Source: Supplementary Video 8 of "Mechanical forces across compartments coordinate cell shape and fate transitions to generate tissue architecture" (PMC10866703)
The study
The authors combine live imaging of whole mouse embryos, mechanical measurements, genetic changes and modelling to ask how the hair follicle placode, a local thickening of the embryonic epidermis, takes shape.

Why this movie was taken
It is part of the description of where cells divide, and is the E15.5 partner of a similar E14.5 movie. An intact E15.5 embryo expresses Histone2B-mCherry (nuclei) and membrane-EGFP (cell outlines) in the epidermis (R26R-RG crossed with K14-Cre). No treatment is mentioned. Left panel: merge, apparently nuclei cyan and membranes magenta; middle: nuclei; right: membranes. The main view is the basal epidermis. The top-left inset in each panel is a zoom of the placode base, in a deeper plane (the caption says 8 mm below, presumably 8 µm). In the first frame, the white circle marks the placode and asterisks are the authors' marks for cell divisions. Spinning disk confocal, ×40 water objective, one frame per 10 min for 80 min (clock 00:00 to 01:20, h:min). Scale bars 50 µm.

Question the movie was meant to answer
Where do cells divide in the epidermis and the placode at this stage, and how often?

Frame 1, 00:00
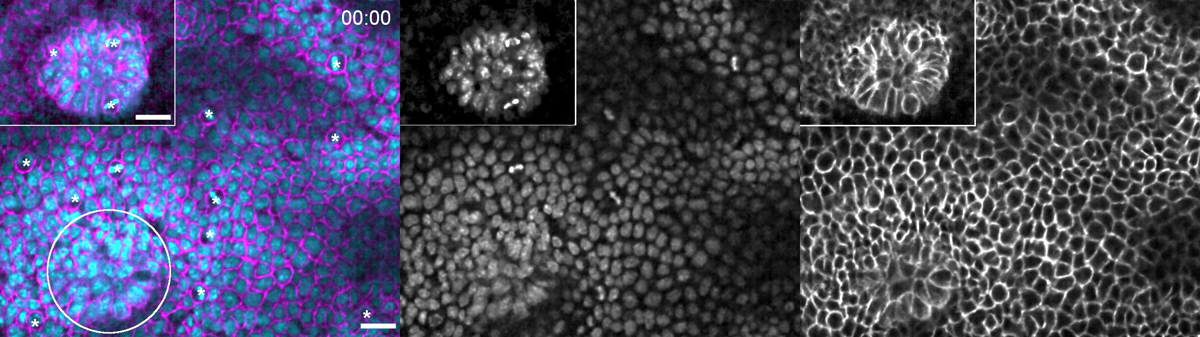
This is the embryonic skin epithelium at E15.5: a proliferative basal layer from which a hair follicle placode is thickening and pushing down toward the dermis. K14-Cre restricts both reporters to the epithelium, so the underlying mesenchyme, including any dermal condensate, is unlabelled. Basal cells normally sit on a basement membrane, replenish themselves and supply the layers above. A placode is known to begin through Wnt and Eda signalling, and cell rearrangement, shape change and division could each help build it. Histone2B-mCherry reports chromatin condensing and separating, while membrane-EGFP shows cells rounding up for mitosis, so the movie can locate divisions and test whether placode growth is matched by local proliferation.

The placode is already a three-dimensional bud, since a compact cluster of crowded nuclei persists in the deeper plane, where many cells are elongated and arranged radially. Division is under way in both compartments. Between placodes, eleven marked basal cells are scattered, many of them smooth circles among polygonal neighbours. About five hold an edge-on chromatin bar inside a single outline and two hold a ring, so these are prometaphase or metaphase cells; none has clearly separated its chromosomes. All eleven lie outside the circled placode, but three more are marked near the rim of its base, including one clear plate, so the placode is not mitotically silent. One frame cannot give a rate.

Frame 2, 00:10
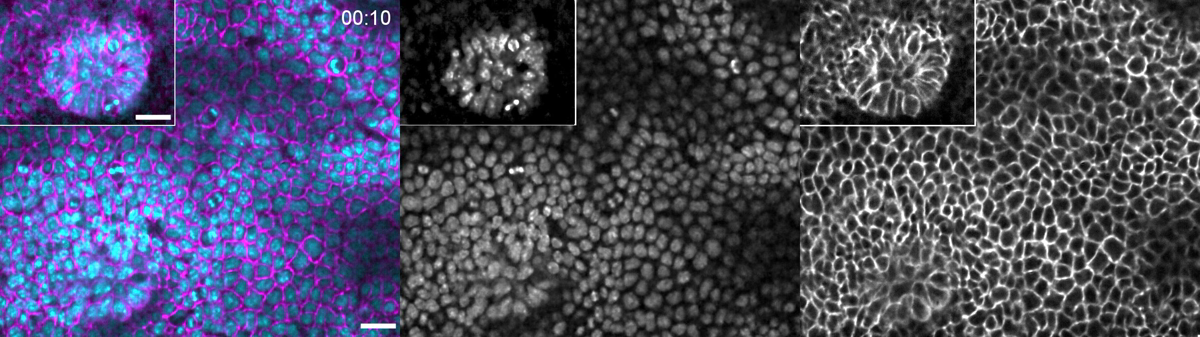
The first basal cells pass through anaphase in this interval, while the placode keeps its overall size and radial cell arrangement. Away from the placode, at least three marked cells that each held one chromatin plate now hold two smaller masses facing each other inside an outline stretched along the same axis. That pairing of chromosome separation with cell elongation is what anaphase should look like, and each pair lies in the plane of the epithelium. A fourth round cell, whose chromatin formed a ring, has become elongated and pinched, so it is probably dividing too. Basal cells in E16.5 epidermis spend only about 10 min in anaphase (PMC6959978), so catching several at once implies that they were close together in the cycle.

Not every cell has moved on. The bright cell about three cell widths from the placode edge, and another far from the placode, still hold single plates inside round outlines, probably still waiting at the spindle checkpoint.

At the placode base, one rim cell keeps an edge-on plate and another shows an open ring of chromatin, a prometaphase or metaphase figure seen face-on. The rim is therefore in mitosis but has not yet divided, and one interval gives no rate.

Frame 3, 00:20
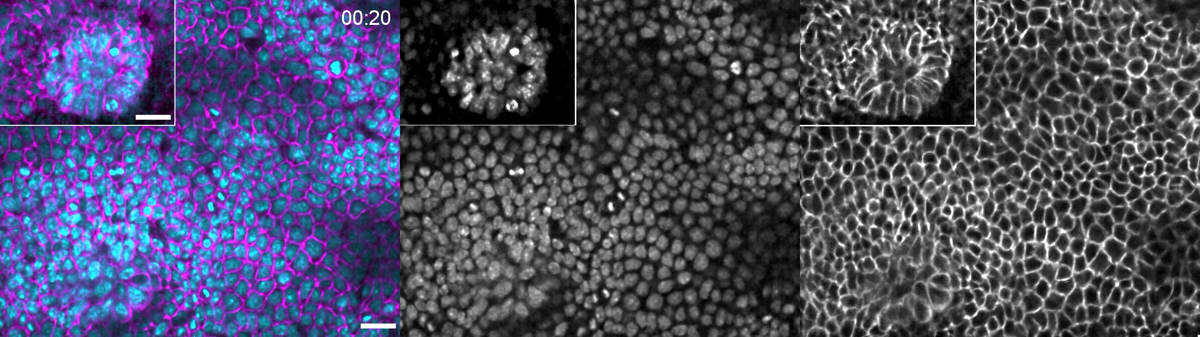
Basal cells between the placodes complete a burst of divisions: by now about seven of the eleven marked cells have become two smaller daughters with membrane between them. The three clear anaphases of the previous interval have moved their chromatin further apart, to more than a nucleus width, and four others, including the pinched cell and one close to the placode edge, now lie as two small outlines where one round cell stood. A single dense mass in a small round outline is therefore usually one daughter, with its sister beside it, paler or out of focus. Most of these sisters lie side by side, which favours two basal daughters.

Two cells lag. The bright cell near the placode keeps an almost unchanged edge-on bar, as in a metaphase still held by the spindle checkpoint, and the far cell has only thickened its plate inside a round outline.

At the placode base, the rim cell that held an edge-on plate now shows its chromatin as a broad disc, so its spindle has turned, as expected before a division axis is fixed. A second rim cell has gathered its ring into one compact mass nearer the placode centre, either a plate seen at another angle or one set of chromosomes whose sister is out of plane. The radial neighbours stay elongated around both.

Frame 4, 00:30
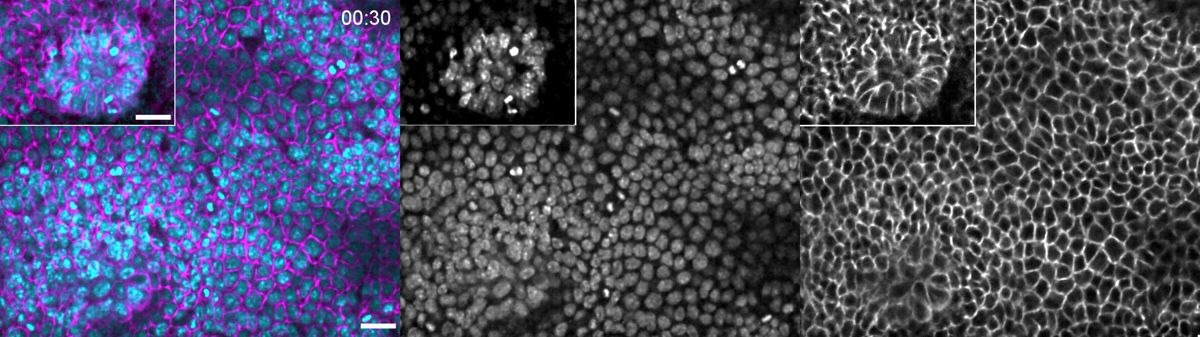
The two laggards, one on each side of the placode boundary, pass from metaphase into chromosome separation in this interval. At the lower rim of the placode base, the rounded cell has split its chromatin into two bright bodies, the best evidence so far that a placode cell completes anaphase. They part along the placode radius, one toward its centre and one toward its edge, after the disc of the previous frame showed the spindle turning. The radial neighbours stay elongated, so the division is absorbed without visible disruption. The other condensed rim cell remains a single compact mass, so neighbouring mitoses are not synchronised.

Far from the placode, the rounded cell that held a plate now shows two masses side by side in the plane while its outline pinches between them, as expected if the checkpoint has released and both daughters will start out basal. With this cell, about eight of the eleven marked cells have visibly divided. The bright cell near the placode has not, although its chromatin bar is now shorter and thicker.

No new plate appears in basal cells that were in interphase at the start. Placode size is unchanged, so these divisions add cells with no measurable growth yet.

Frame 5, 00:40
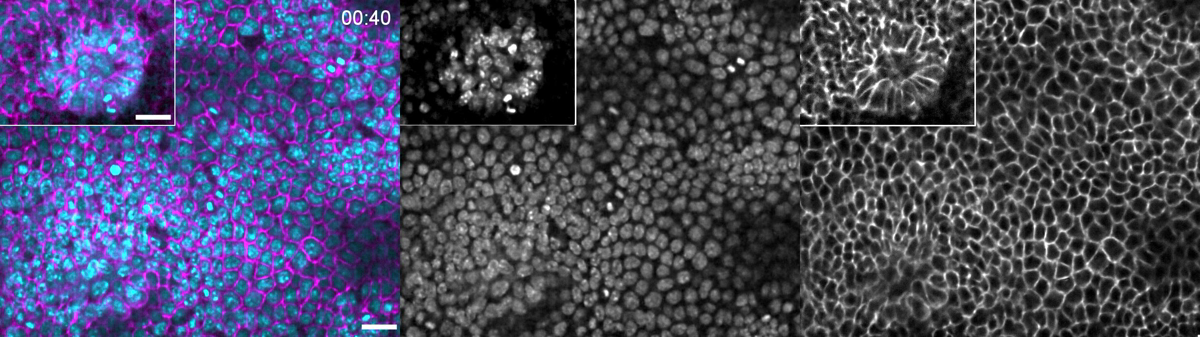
The basal epidermis is now mostly completing divisions rather than starting them. The chromatin masses far from the placode are about a nucleus apart, and a membrane-EGFP boundary lies between them, so this cell has finished cytokinesis within about 20 min of its plate. At the placode base, a bright membrane spot lies between the two separated masses on the lower rim, as expected where the furrow closes. Daughters of the earlier divisions stay paired and condensed. The small round cell beside the placode with dense chromatin is one of them: its mother divided in the plane two frames ago, and the paler sister lies next to it.

The bright cell near the placode changes most. Its bar has collapsed into a compact round mass, only about 60% as wide as the bar was long. A plate simply turned to face us should look like a broad ring or disc, as it did in other cells here, so a plate alone fits poorly. It may have divided perpendicular to the epithelium, leaving one sister out of view, or its chromatin may be collapsing in a dying cell.

The other condensed rim cell has still not clearly separated its chromosomes, and I see no new plate in either compartment.

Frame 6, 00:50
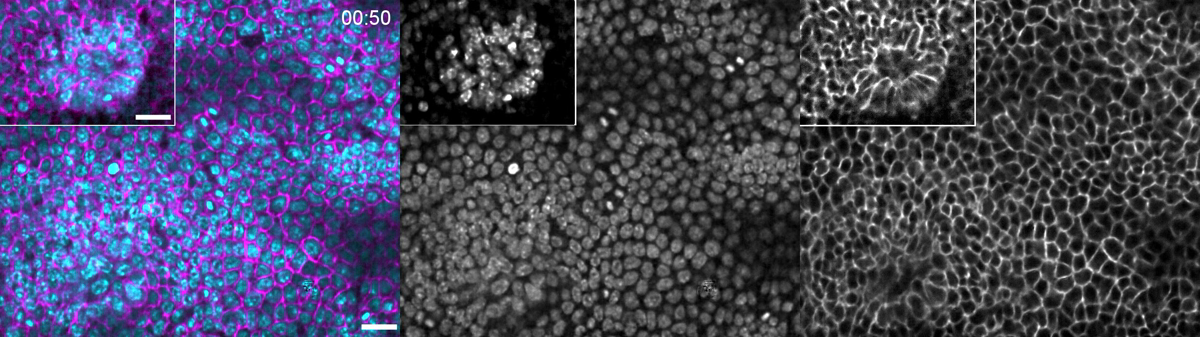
Basal cells show no new anaphase in this interval. A second dense body has appeared beside one already known away from the placode, but this is not a fresh split: the two sister masses and the membrane between them have been there since the first 20 min, and the fainter sister has now come into focus. Its delayed appearance suggests that this daughter sat at a slightly different depth, so the division was probably somewhat oblique. In E16.5 epidermis, oblique daughters commonly reorient toward the plane during telophase (PMC6959978), which could also bring a sister into view.

The other pairs have barely moved and are mostly still condensed. The bright cell near the placode keeps its compact round mass while its outline is no longer a clean circle, which weakens a simple metaphase delay.

At the placode base, the outer of the two sister masses on the lower rim fades abruptly while the inner one stays as bright as before. Decondensation should affect both sisters alike, so the outer daughter has probably left the optical plane. More nuclei of the surrounding epidermis also appear around the base, consistent with that plane shifting relative to the tissue. The radial packing persists.

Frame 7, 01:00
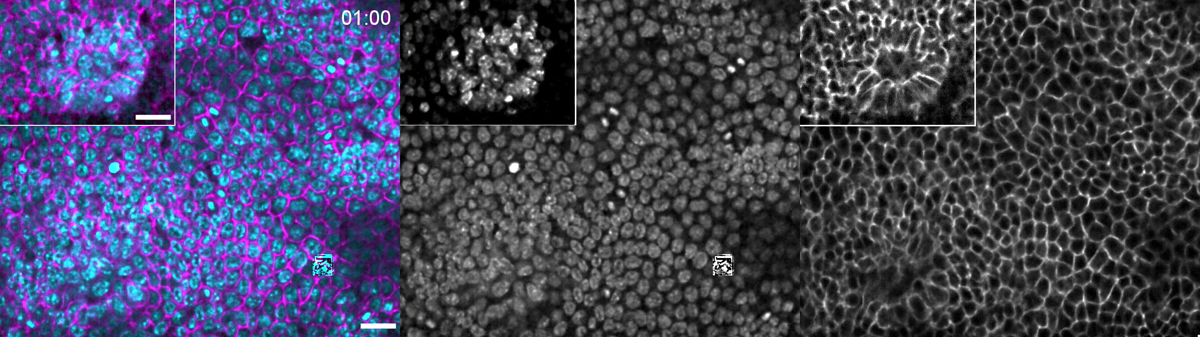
Basal cells that have already separated their chromosomes are now rebuilding nuclei, and I see no clear new anaphase in the epidermis between placodes. Membrane has lain between these sisters for at least 20 min, so cytokinesis is over, yet both chromatin masses of the pairs far from the placode remain compact and roughly twice as bright as ordinary nuclei. Other daughters have softened, especially one close to the placode edge, so nuclear re-formation runs at different speeds. The pairs hold their spacing, so chromosome separation was quick and recovery is slow. Where both sisters are visible they remain in or close to the basal plane, with no sign yet of a daughter leaving for the layer above.

The bright cell near the placode still holds one compact round mass after an hour.

At the placode base, the inner daughter on the lower rim keeps bright, condensed chromatin, while its outer sister is only faintly visible. Another elongated, very bright chromatin body has appeared at the opposite rim. It could be a cell condensing its chromosomes, but the deep plane is also changing, so a nucleus moving into view is as likely. I see no separation or growth.

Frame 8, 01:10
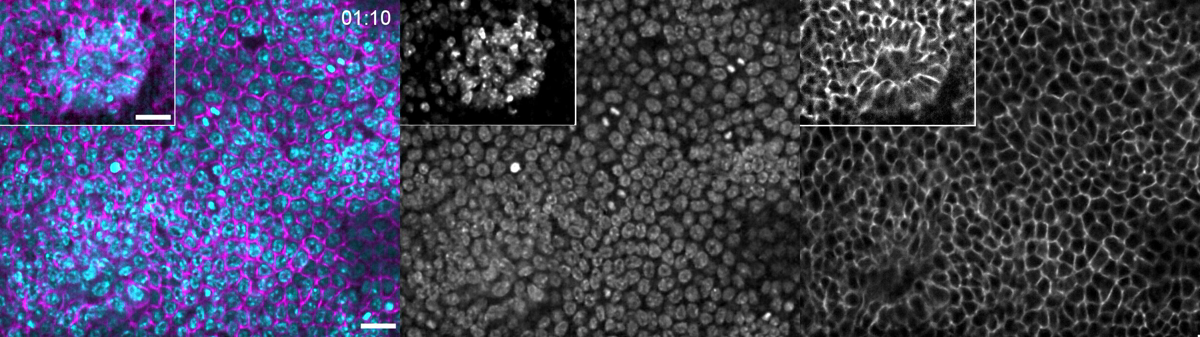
The epidermis changed little over these 10 min. I see no clear new anaphase, and the basal cells keep their neighbours, so the tissue is still in the aftermath of divisions that began earlier. Away from the placode, the sister chromatin pairs are still condensed and have hardly moved apart, consistent with daughters that stay basal while their nuclei slowly re-form. Single dense bodies elsewhere are mostly daughters whose sisters are paler or deeper, so they should not be counted as new mitoses. Two marked cells still show one body with no identifiable sister.

The bright cell near the placode still holds one compact chromatin mass after 70 min. A division perpendicular to the sheet would hide the second daughter, and a dying cell would look much the same, so it cannot be counted as a completed division from this plane.

At the placode base, the inner daughter on the lower rim is as bright as before and its outer sister remains faint. The second rim cell also keeps its compact mass. The bright body at the opposite rim persists without splitting. Elongated cells still converge radially and the placode has not visibly enlarged, so its one visible division has been accommodated without altering its form.

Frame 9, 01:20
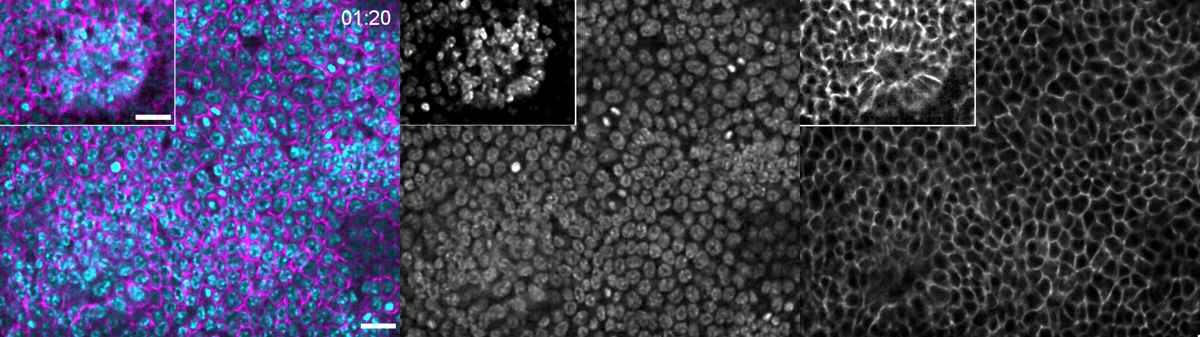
The epidermis stays in the same state: basal cells keep their neighbours, and I see no convincing new anaphase. One sister pair away from the placode has softened and lost some brightness without changing its spacing, consistent with nuclei re-forming. The other two clear pairs remain compact an hour or so after separating, which is slow. Two single bodies farther away still lack a visible sister.

The bright cell near the placode ends the movie with one compact mass. It had a plate for at least 20 to 30 min and a smaller round mass for the last 40, so a single arrested metaphase is not the best reading; a perpendicular division or cell death fits better, and the view cannot separate them.

At the placode base, the inner daughter on the lower rim has dimmed slightly and its sister has gone from the plane, while the second rim cell stays compact. Elongated cells still converge around the centre. Over the movie, about eight of eleven marked epidermal cells and one of three marked base cells visibly complete division, nearly all in the first 30 min, and no new plate follows in the epidermis between placodes. The placode does not visibly grow. One embryo over 80 min cannot show whether the rates differ.

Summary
The E15.5 epidermis renews itself through scattered basal divisions while the placode persists as a bud of elongated cells arranged radially around a centre. At 00:00, Histone2B-mCherry and membrane-EGFP show single chromatin plates or rings in rounded cells, both in the surrounding epidermis and at the placode base. At 00:10, at least three epidermal cells are in anaphase, and by 00:20 about seven of the eleven marked cells have become two daughters. An eighth, far from the placode, separates its chromosomes by 00:30, as does one rim cell at the placode base, after its plate turned and along the placode radius. Neighbours accommodate these events without visible disruption or placode enlargement.

After 00:30 the tissue is in the aftermath. No new plate appears between placodes, and several sister pairs stay condensed for 50 to 60 min. The brightest mitotic cell near the placode changes from a bar to a smaller round mass at 00:40 and never shows two daughters, through a perpendicular division or death. More surrounding epidermal nuclei enter the inset with time, so its plane shifted relative to the tissue. The membrane signal in the main view also halves, which makes late rounding harder to see.

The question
The movie answers where cells divide, but only partly how often. At 00:00, eleven authors' marks lie in the main plane, all outside the circled placode, and three lie near the rim of its base. The epidermis between placodes and the deep placode are therefore both mitotic, while the upper part of the placode has no marked division. Frames 00:00 to 00:30 show this best. About eight of the eleven, but only one of the three, visibly complete division. Against roughly 300 to 380 nuclei detected outside the circle and at least 25 at the base, the marks are about 3% and up to about 12% of cells. The base is undercounted and rests on three cells, so this does not show a higher rate there. In the E14.5 partner movie all marks lie outside the circle, but it shows no deeper plane.

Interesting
First, cells already in mitosis at the start mostly divide, but hardly any follow. If mitosis lasts an hour or less, eleven at once predicts about as many new entries in 80 min; I see none between placodes. Daughters also stay condensed, and many interphase nuclei become clumped or rim-bright late in the movie. In the E14.5 movie several mitotic cells keep rings or plates for the whole 80 min, so slow mitosis may belong to the imaging conditions. Low oxygen or phototoxicity are candidates: HeLa cells carrying H2B-mCherry compact their chromatin after 1 h without oxygen and nutrients (PMC4635527). My confidence is moderate for the pause and low for its cause. Varying light dose and oxygen while measuring mitotic entry and duration would test it.

Second, all three marked figures at the placode base lie near its rim. Nuclei may move there before division, or the rim may be a more proliferative domain. My confidence is low with so few events. Tracking nuclei in full volumes, with EdU and phospho-histone H3 staining, would separate these.

Third, the radial cells at the base converge on a centre that lacks sharp outlines, clearest at 00:40 to 01:20, yet holds several large nuclei. The radial cells may narrow apically around a core of other cells, or the plane may cut tapered cells obliquely. In tooth placodes, basal cells narrow apically without enriched apical myosin, and contraction of the layer above is proposed to bend the sheet (PMC4784948). I am confident of the pattern, not its mechanism. Phospho-myosin staining, 3D segmentation and local laser ablation would test it.

